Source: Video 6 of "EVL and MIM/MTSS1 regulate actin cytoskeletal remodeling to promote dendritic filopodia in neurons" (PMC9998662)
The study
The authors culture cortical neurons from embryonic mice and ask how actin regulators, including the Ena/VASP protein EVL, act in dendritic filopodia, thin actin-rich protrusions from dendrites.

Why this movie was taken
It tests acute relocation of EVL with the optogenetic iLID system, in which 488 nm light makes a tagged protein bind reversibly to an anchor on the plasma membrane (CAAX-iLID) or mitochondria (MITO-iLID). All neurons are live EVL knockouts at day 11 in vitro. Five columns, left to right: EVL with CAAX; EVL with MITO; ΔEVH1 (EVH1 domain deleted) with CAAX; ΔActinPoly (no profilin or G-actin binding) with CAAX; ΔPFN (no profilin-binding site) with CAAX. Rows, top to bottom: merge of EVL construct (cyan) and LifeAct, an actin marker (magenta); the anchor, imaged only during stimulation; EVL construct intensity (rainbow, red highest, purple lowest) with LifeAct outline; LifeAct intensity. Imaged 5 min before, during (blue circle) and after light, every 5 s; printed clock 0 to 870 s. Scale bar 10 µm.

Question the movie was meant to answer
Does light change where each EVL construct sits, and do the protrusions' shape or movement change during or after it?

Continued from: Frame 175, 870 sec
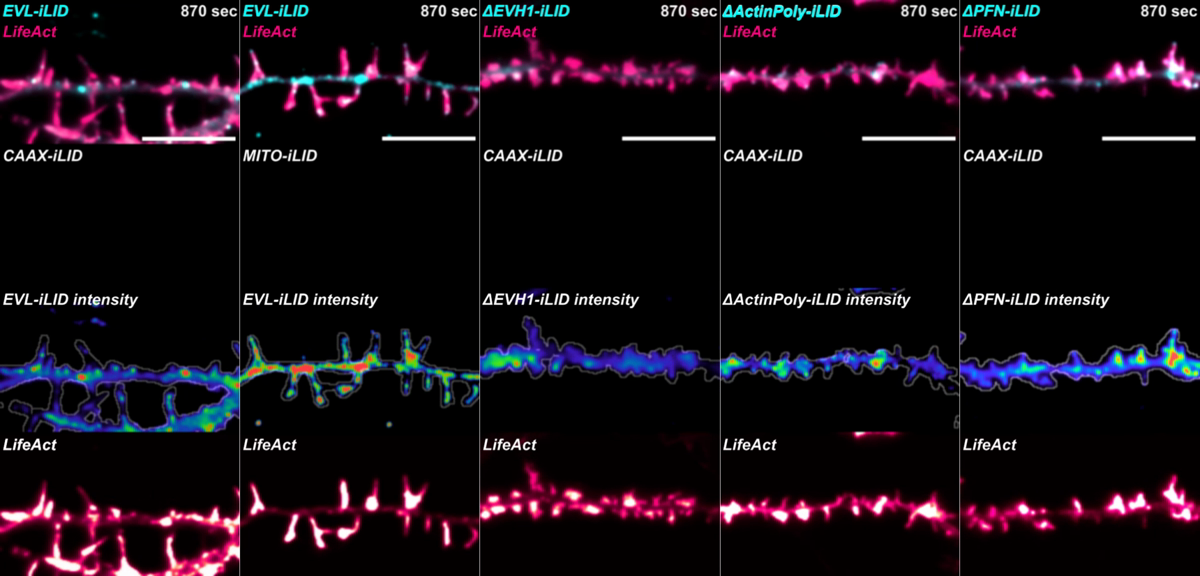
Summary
Dendritic filopodia and stubbier protrusions are held up by actin filaments that assemble, disassemble and rearrange; EVL exchanges between cytosol, filaments and tips, so light can redirect it. During the dark baseline (0–300 s), protrusions remodelled without coordinated change. In the MITO neuron, mitochondria captured EVL within 5 s of light. Protrusions then emptied, free EVL probably first and bound EVL more slowly, until only traces remained by 425 s. Actin bundles stayed. After light (by 575 s), EVL reappeared in protrusions from about 595 s and was back throughout them by 720–870 s.

Under CAAX, displayed signal of every construct rose gradually, about fourfold (sixfold for ΔPFN) by 530–565 s, with half-rise times of roughly 30–60 s, and fell after light, while LifeAct did not follow. The gradual rise argues against light-channel signal. In the companion movie of wild-type neurons, EVL rises likewise under CAAX while MIM in the same dendrite does not, which argues against focus. Membrane recruitment is the best reading, including for ΔActinPoly.

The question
Yes for location: EVL moves to mitochondria and returns, and all four CAAX constructs are recruited and released.

Movement also changes, differently by construct. Outline change over 15 s rises by about half in ΔEVH1 and wild-type EVL under CAAX. ΔEVH1 turns from rounded knobs to slender, mobile spikes, then back after light; wild-type filopodia lengthen, most clearly at 485–580 s, and outlast the light. ΔActinPoly shows no increase despite similar recruitment, which argues against an effect of light or imaging alone. ΔPFN rises only about a fifth, without more large moves. In the MITO neuron, moves larger than about 0.4 µm fall by roughly half and do not clearly recover; lengths hold. So EVL at the membrane probably promotes protrusion through its actin-assembly sites, without needing EVH1 docking. This is one neuron per construct, and the effect needs counting across many.

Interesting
1. ΔEVH1 bypasses its missing docking domain once light supplies the membrane, and its response starts within about 25 s. Docking may serve mainly to place EVL. In frog growth cones, Ena meeting the membrane adaptor TOCA-1 accompanies filopodial protrusion [PMC11006392]. I am moderately confident; recruiting EVL that lacks both EVH1 and the actin-assembly sites would test it.

2. EVL leaves some MITO protrusions later than others, with foci in the bent one lasting to about 425 s. This could reveal a slowly exchanging tip- or filament-bound pool, though distance from the mitochondrion could matter. Photobleaching recovery at tip and shaft, including an F-actin-binding mutant, would test it.

3. After EVL loss, a pair of MITO protrusions merges at its base into an actin-rich wedge by 450 s and stays so. Other factors, perhaps Arp2/3, could favour wide networks when EVL is withdrawn. This is a guess from one site; compare wedge frequency with an inert iLID cargo and with Arp2/3 inhibited. ΔActinPoly's recurrent thick patches (125–275 s, 605–780 s), which form in the dark, caution that such remodelling can be spontaneous.

